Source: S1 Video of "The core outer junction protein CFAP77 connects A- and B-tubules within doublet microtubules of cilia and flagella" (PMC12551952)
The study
The authors made Cfap77-knockout mice with CRISPR/Cas9 (a deletion of about 31 kb covering exons 2 and 3) to test what CFAP77 does in mammalian cilia and sperm flagella. Earlier structural work placed CFAP77 at the outer junction of the axoneme's doublet microtubules, the region where the B-tubule meets the A-tubule.

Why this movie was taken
It is part of the basic examination of semen from the knockout males, alongside sperm counts, morphology and motility measurements. Two panels play side by side, labelled in the frames: wild type (WT) on the left, Cfap77-KO on the right. Each shows many live mouse sperm in fluid, seen by transmitted light; no fluorescent marker is mentioned, so colours and bright halos report no label. The file has 298 frames. Frame interval, real duration, magnification, scale, medium, temperature and whether the sperm were capacitated are not given for this movie; no clock or scale bar is visible in the frames supplied.

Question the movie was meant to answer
How do sperm of each genotype move, and do the two differ in any way?

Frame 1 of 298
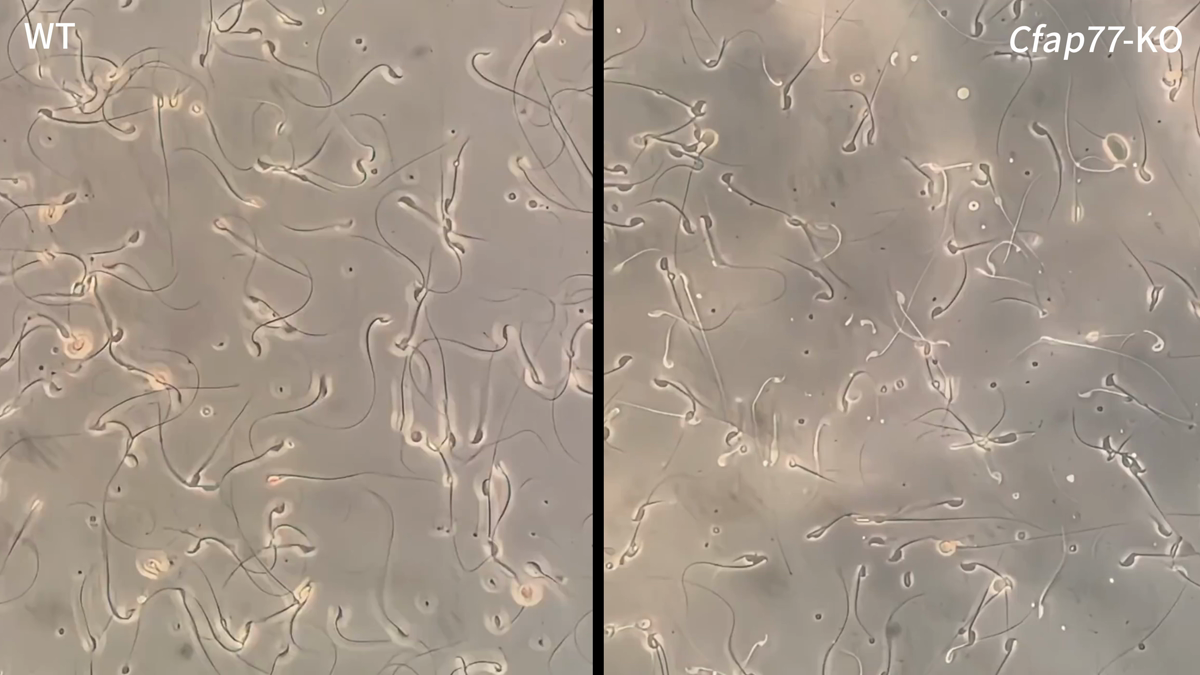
Each cell here is a mouse sperm: a hooked head carrying the compact nucleus, a thicker midpiece wrapped in mitochondria, and a long tapering tail. Through the tail runs the axoneme, nine doublet microtubules around a central pair. Dyneins fixed to each A-tubule walk along the neighbouring B-tubule, using ATP; because the doublets are anchored and cross-linked, sliding becomes bending, and alternating activity on opposite sides sends waves toward the tip. CFAP77 sits where the B-tubule's wall joins the A-tubule, so it probably helps hold that seam against the strain of beating. The experiment asks whether flagella without it still generate effective waves.

Both genotypes supply many separate sperm with recognisable heads and long tails, so losing CFAP77 does not prevent flagella from being built, though internal defects would be invisible at this scale. Many wild-type tails hold broad C- or S-shaped curves, as expected of flagella caught at different phases of a beat. Knockout tails include curved ones too, but several look rather straight, which could reflect weaker bending, beat phase or chance. One instant cannot separate a beating tail from a passively bent one, so motility in either genotype remains open until the next frames.

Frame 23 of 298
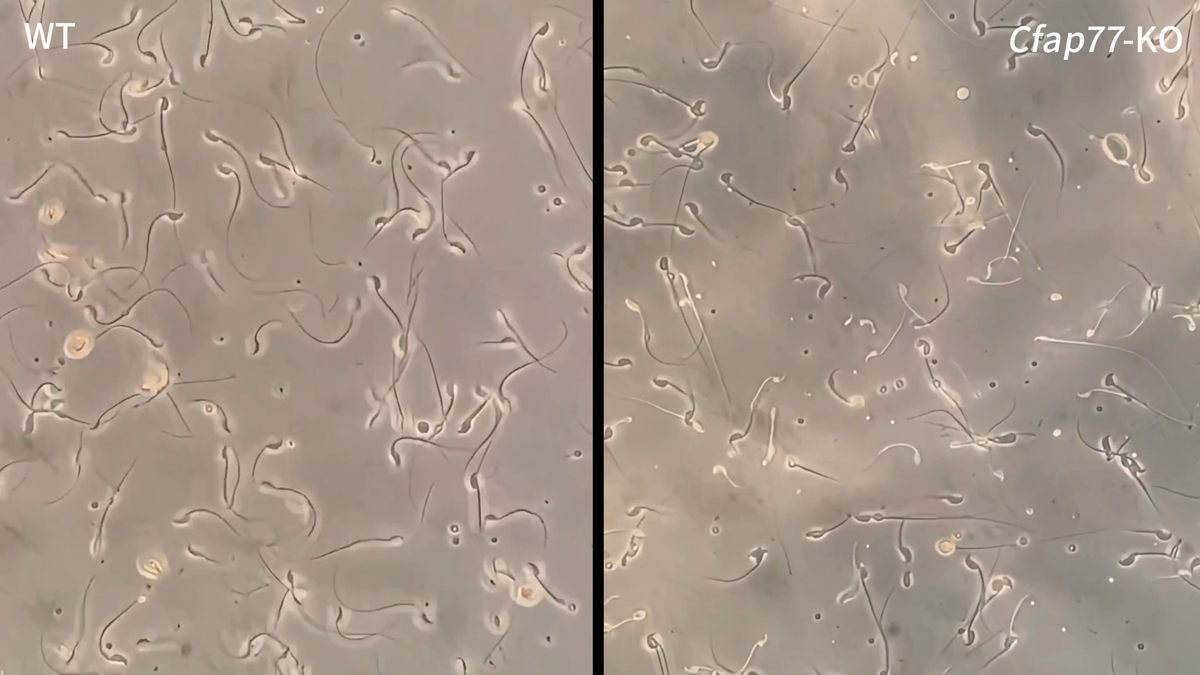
The wild-type flagella are producing travelling bends that drive the cells through the fluid: over this interval most sperm have changed both place and tail curvature, entering and leaving the central area within a few frames. Round cells and debris among them hold their positions, so bulk flow is not carrying the sperm; dynein-driven beating is. A few wild-type sperm stay put, apparently stuck or tangled.

The knockout population behaves differently. Many heads remain where they were, and several straight tails keep nearly the same posture, which argues against the earlier possibility that they were merely caught at one beat phase. Yet other knockout tails re-bend, and a few sperm appear in new places, so axonemes without CFAP77 can still generate force. Weaker doublet seams might make sliding less effective or less reliable, but this is a guess: dead cells, adhesion to the glass or sample handling could also leave sperm stationary. Without a time scale, beat frequency and speed cannot be judged.

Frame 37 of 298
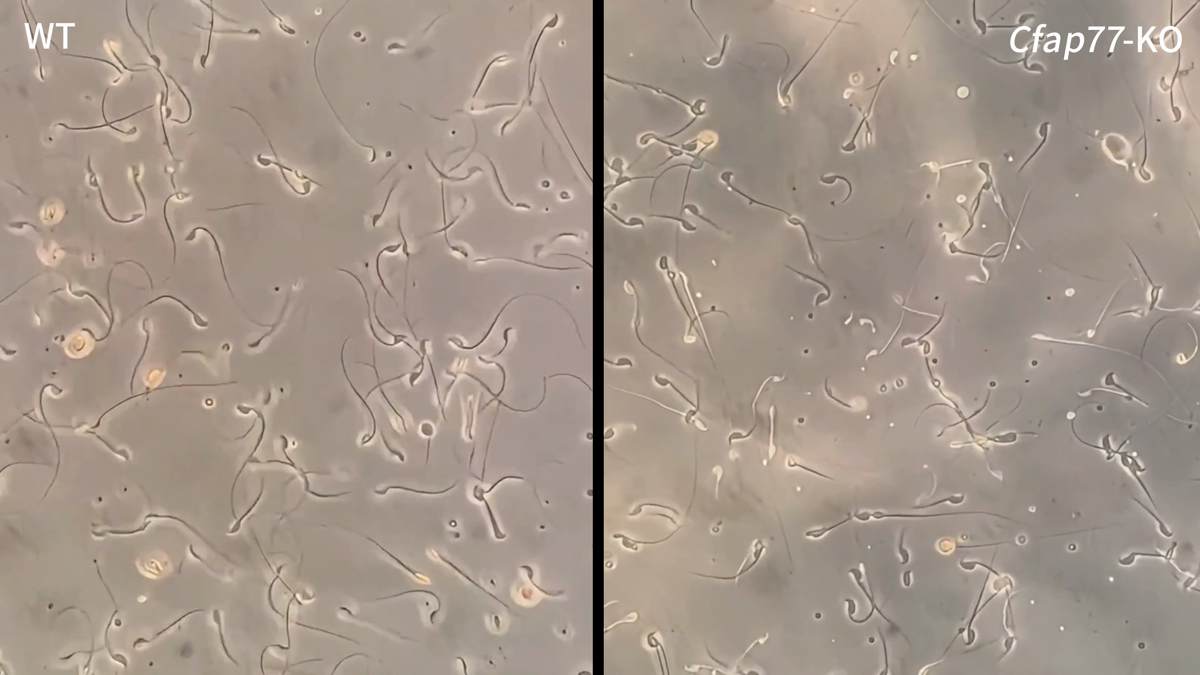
The wild-type axonemes keep switching bend direction, and that alternation powers both free and held cells. Free swimmers pass through S-shaped postures, with opposite curvatures along one tail, and turn over from frame to frame. One sperm is especially informative: its head stays beside a small particle while its midpiece and tail swing from a curve to nearly straight and back to one side. It is probably stuck at the head, yet its dyneins keep working, so adhesion stops travel without stopping the beat.

That makes sticking alone a poor explanation for the straight knockout tails that hold almost the same posture throughout; those axonemes are probably inactive or blocked, although dead cells or tails stuck along their length would look similar. Other knockout sperm still reshape their tails or turn up in new places, including a long-tailed cell near the panel's edge. Loss of CFAP77 therefore leaves a mixed population rather than uniform paralysis, with fewer cells apparently travelling.

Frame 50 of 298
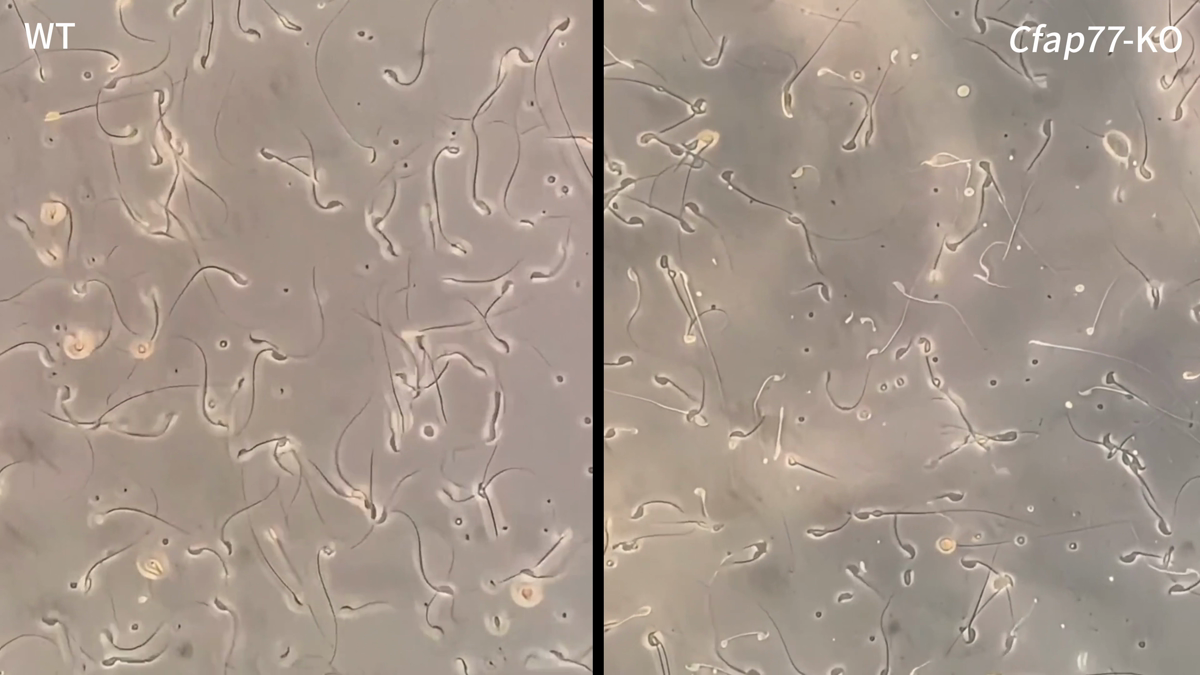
Wild-type flagella keep turning dynein-driven sliding into propulsion: free sperm have again swapped places and tail curvatures, while the round cells among them stay where they were. At this size water's viscosity dominates, so a sperm cannot coast; each change of place therefore needs continued beating. A held wild-type sperm in the upper middle keeps its head and nearly straight tail while neighbours cross it, so wild type also contains stationary cells.

In the knockout, many heads and straight tails remain as before, including the end-to-end pair with a long trailing tail. Yet a small curved sperm has left its earlier place, and another now shows a deep U-shaped tail. CFAP77-less axonemes can thus apparently still form large bends. The deficit may lie in how many cells beat, or how well bends propagate, since simple back-and-forth bending yields no net travel in viscous fluid. These frames cannot separate those options.

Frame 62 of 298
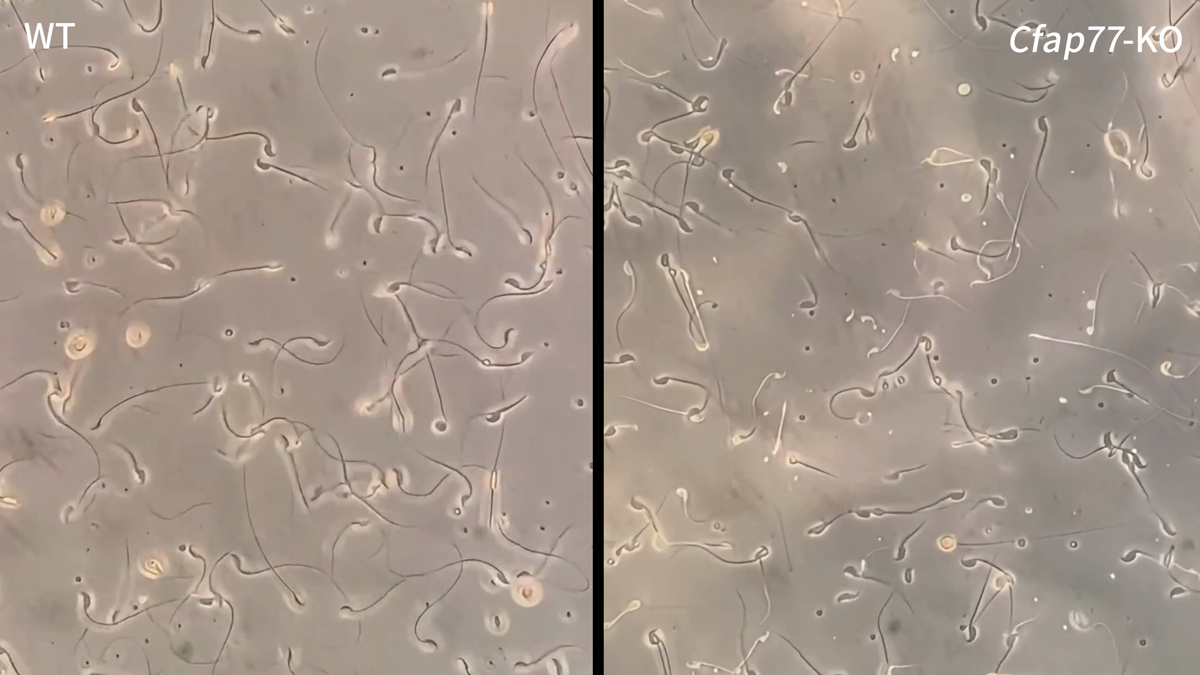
The wild-type population keeps swimming, but its axonemes do not all work at the same pace. Near the centre, one wild-type sperm keeps an arched midpiece and tail, unchanged in one frame after another for about ten frames, while faster neighbours cross the area. Its arch then flattens into a nearly straight tail, with the head only slightly advanced. That bend is probably turning over slowly, perhaps from low ATP or a drag on the tail. Nearby, the stuck wild-type sperm remains straight.

In the knockout, many straight cells still keep their posture, including the end-to-end pair: a neighbour whose head stays put only lays its beating tail across the pair and lifts it off again. The active minority is clearer, since the U-shaped tail has opened into a looser curve and other tails have re-bent around heads that barely moved. One knockout sperm below the centre also travels head-first, about two head lengths in twelve frames, with its head swinging widely from side to side. A flagellum without CFAP77 can thus propel a cell, though slowly here. Bending without progress in the others fits poor wave propagation, but tethered heads would look the same.

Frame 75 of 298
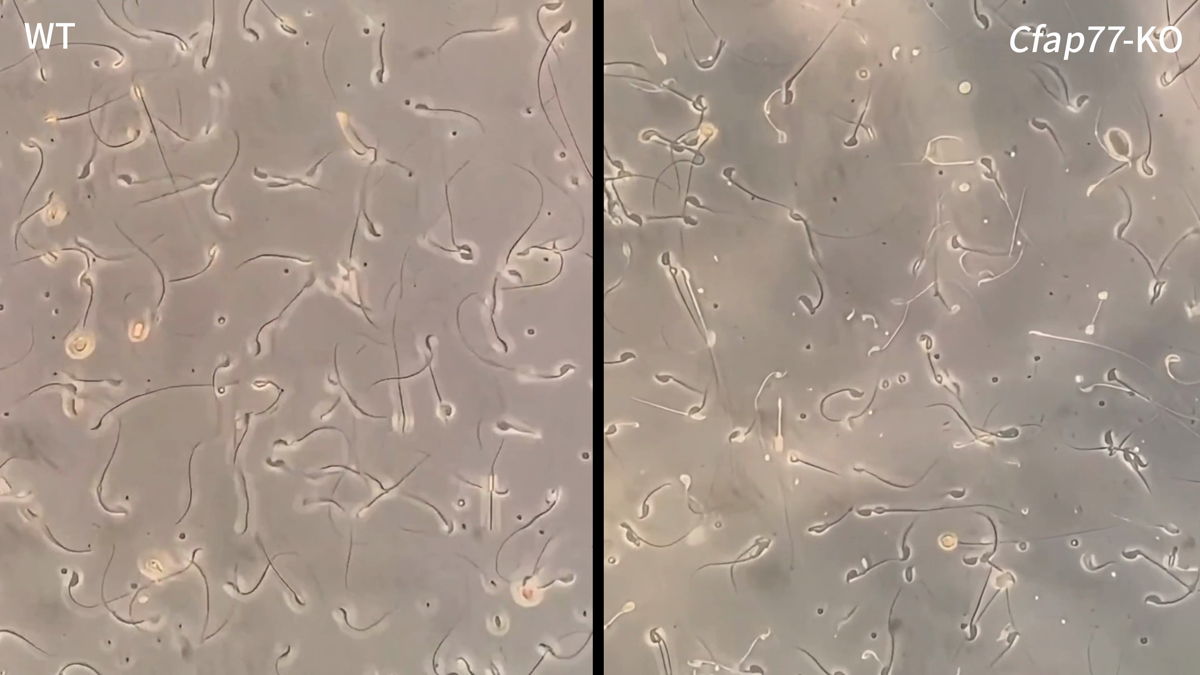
The wild-type flagella move enough fluid to disturb their surroundings. As swimmers crossed beside one of the round cells, it changed from a disc to a narrow profile without leaving its place; probably a passing tail or its flow tipped it edge-on. Most free sperm again changed place and curvature, but one wild-type sperm kept its head and long, shallow arch throughout. A bent shape is therefore no proof of beating: a flagellum can be held in a curve, so changing shape is the better test.

By that test, part of the knockout population remains active. The loosely curved tail beside the central pair has tightened into a near-ring, a hooked tail to its left has straightened around an almost fixed head, and a lower cell has taken up a wide arc. Large, reversible bends without CFAP77 suggest that dyneins still work in these cells, yet their gain in distance is small. The sperm below the centre does better, advancing about two more head lengths while its head yaws from side to side, so much of its beat probably goes into swinging the head. Many others, including the straight pair at upper left, remain inert, whether paralysed, dead or adhered.

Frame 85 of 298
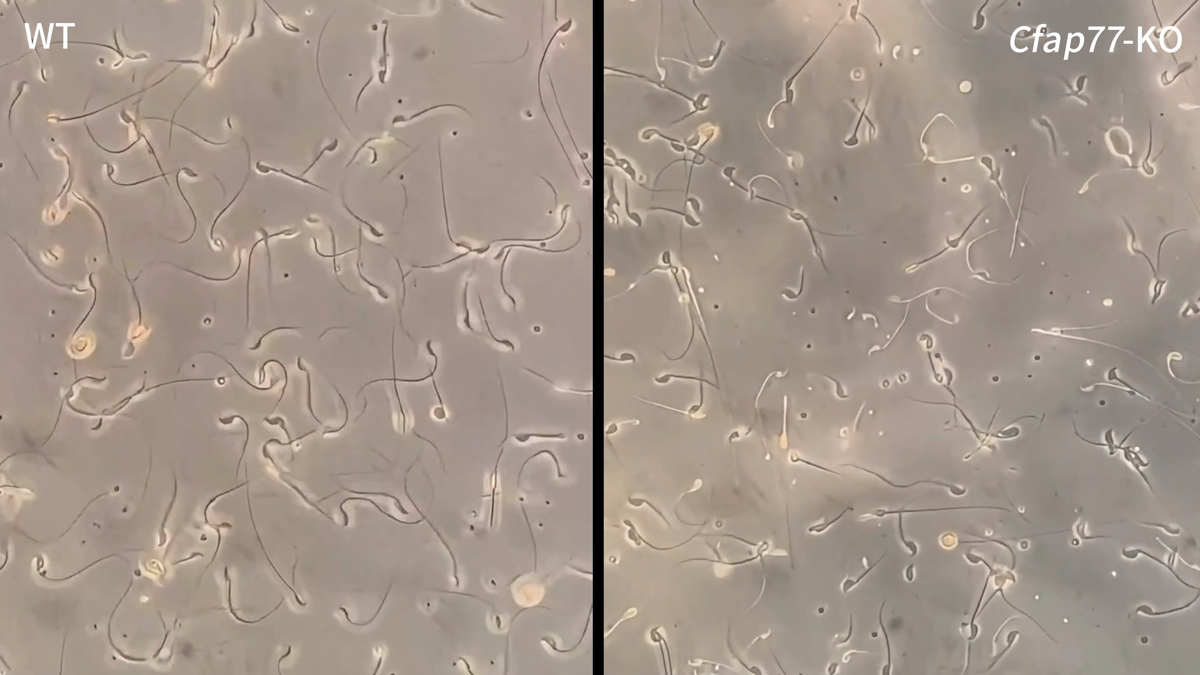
A wild-type flagellum here shows how bending becomes travel. In the lower middle, what appears to be one sperm first keeps its head nearly in place while its tail goes from almost straight to a deep S, then advances head-first as the curves shift along the tail. A slender tail meets more drag sideways than lengthwise, so bends passing toward its tip push the cell forward. The initial delay, perhaps a brief attachment or a turn, shows that even a working axoneme can beat without progress for a while. The side-by-side wild-type pair just above still holds its heads in place.

One stalled knockout beat is therefore weak evidence of a wave defect; persistence across many cells counts for more. Knockout tails have again re-bent: the near-ring has opened or left, and an arch has formed beside a nearly stationary head at upper left. Yet the tangled cluster at lower right and many straight cells remain unchanged, so fewer knockout cells visibly travel. Poor force transmission, low viability or adhesion could still explain this.

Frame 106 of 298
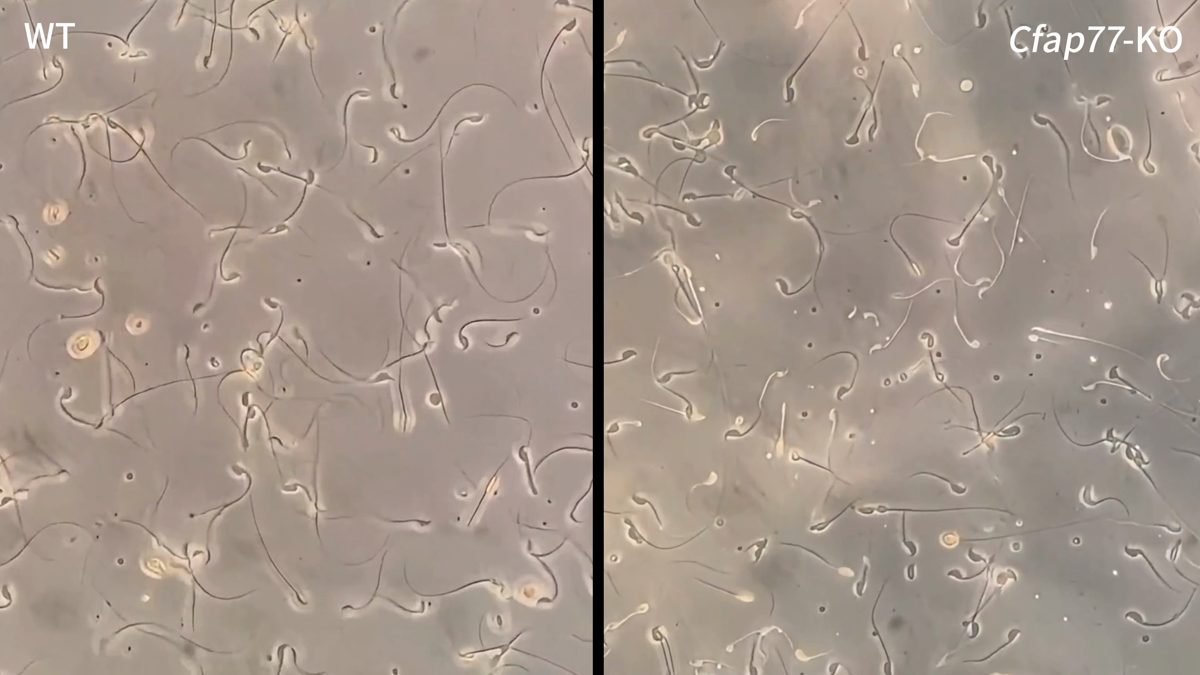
Wild-type sperm do not all move by their own beat. A rod-like wild-type sperm near the large round cell at lower right tilts by about 30 degrees and starts to swing back, yet its midpiece stays straight throughout. Swimmers and a neighbouring held sperm cross beside its tail meanwhile, so it was probably pushed or dragged round, and a change of angle alone is no sign of dynein activity. At the left, a tightly hooked sperm opens and closes its loop with little progress, probably tethered or tangled, while its free neighbours cross the area and leave. The side-by-side pair and the long-arched sperm remain fixed.

The knockout passes the stricter test of changing curvature: left of centre, a nearly straight tail has bent into a long curve, and others have re-formed arcs beside heads that moved little. Two sperm have also entered a cleared patch at lower left, advancing head-first over successive frames while the heads around them stay put, so some CFAP77-less flagella do propel cells. They cover about a quarter to a third of a head length per frame, whereas a free wild-type sperm measured earlier covered more than half, if the two panels share scale and frame rate. Most straight cells remain unchanged, so the mixed-population reading stands.

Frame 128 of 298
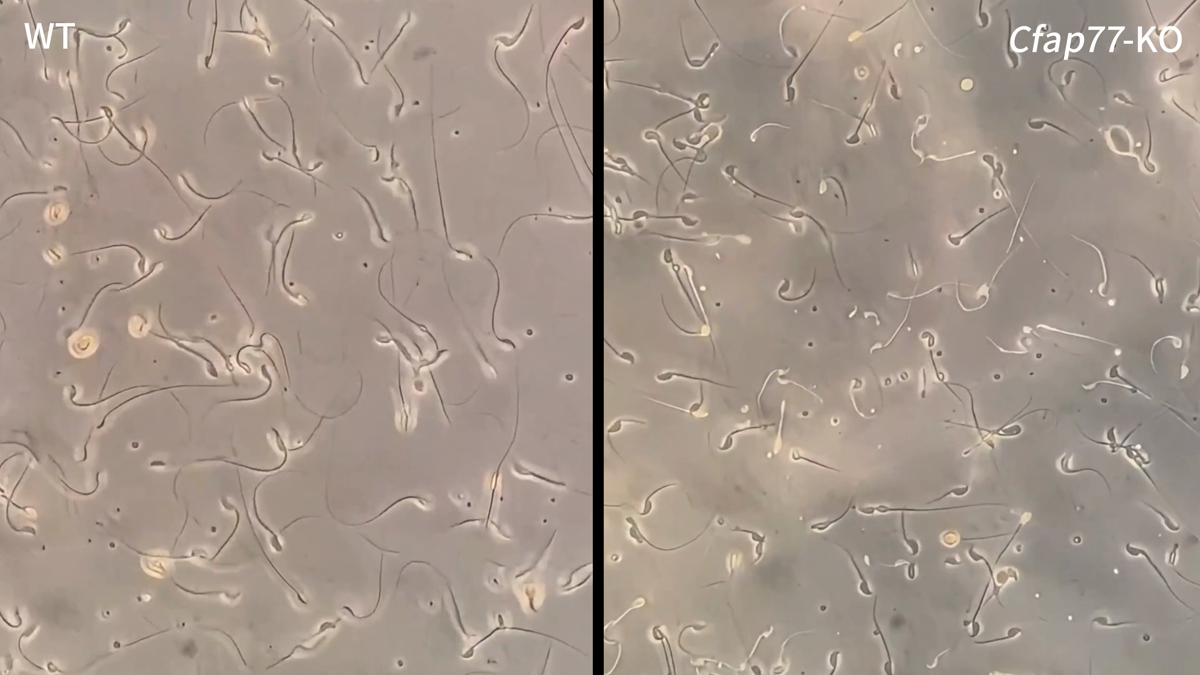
The free wild-type sperm keep generating new waves, and the central area is restocked with different cells and tail postures within a few frames. The hooked sperm near its middle keeps its head in place while its front loop, at first a near-ring, opens into a hook. Midway, a second sperm comes to rest with its head against the hook's crest and lets its tail hang beside it, so the two flagella are now easily confused. The rod-like sperm near the lower-right round cell has swung back almost to its first angle, still without bending, which supports passive turning about an attachment.

In the knockout, the two sperm no longer advance through the cleared patch at lower left, while heads around them hold position. That pattern fits swimming better than local drift, so some CFAP77-less flagella do propel cells. A wide arc at lower left, by contrast, keeps exactly the same curve throughout, so that tail is probably locked or stuck in its bend rather than beating. Most straight cells still keep their posture, so the difference looks like fewer effective swimmers rather than abolished motility.

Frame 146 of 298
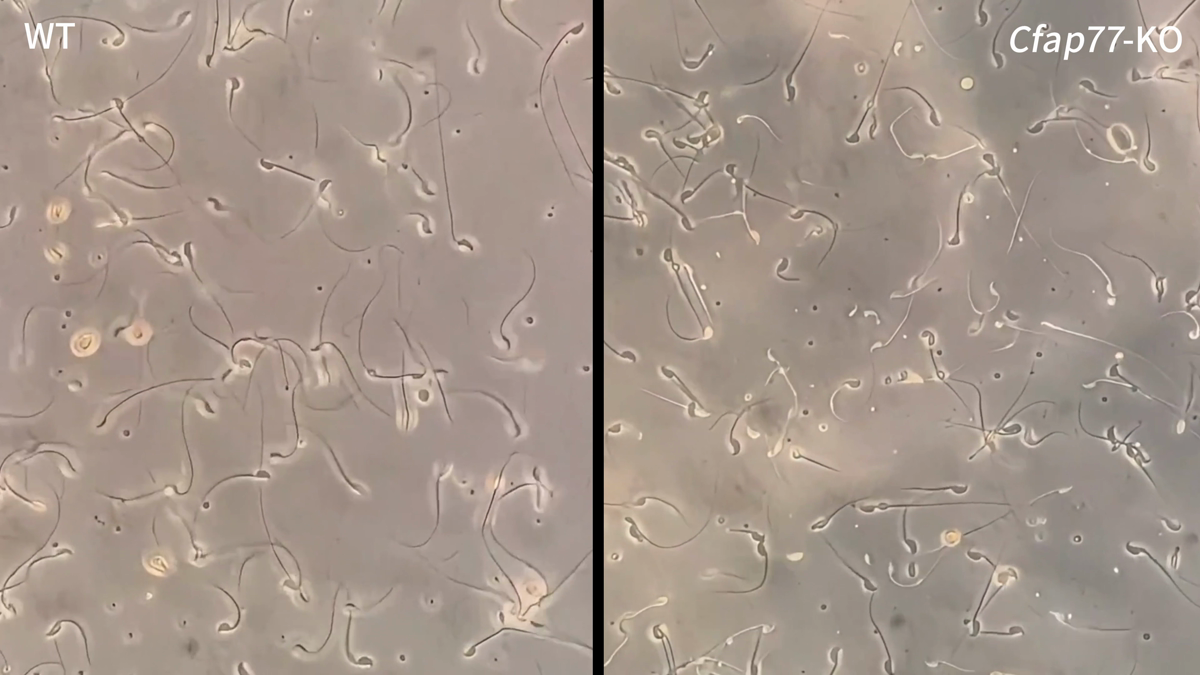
The hooked wild-type sperm now looks like a cell held in a bend. Its head stays beside the same small particle and its front part curves toward the same side in every frame, while most of the movement around it belongs to other cells: a passing swimmer draws a wide loop beside it and leaves, and the sperm resting on its crest swings its hanging tail. One-sided dynein activity, a tether's bias or a stiffly bent midpiece could each keep such a curve. In other work, calcium entry causes deep, asymmetric bends in hyperactivated mouse sperm, but one held cell cannot show that state here. Free wild-type neighbours keep crossing the area, while the side-by-side pair and the long-arched sperm remain fixed.

In the knockout, a tail left of centre has tightened from a gentle curve into a hook, and one at lower left has swung into a broad bend, both with heads almost in place. These axonemes apparently still bend without CFAP77. The upper-left straight pair and lower-right tangle are again unchanged, leaving the mixed-population reading intact, with poor propulsion and tethering still unresolved.

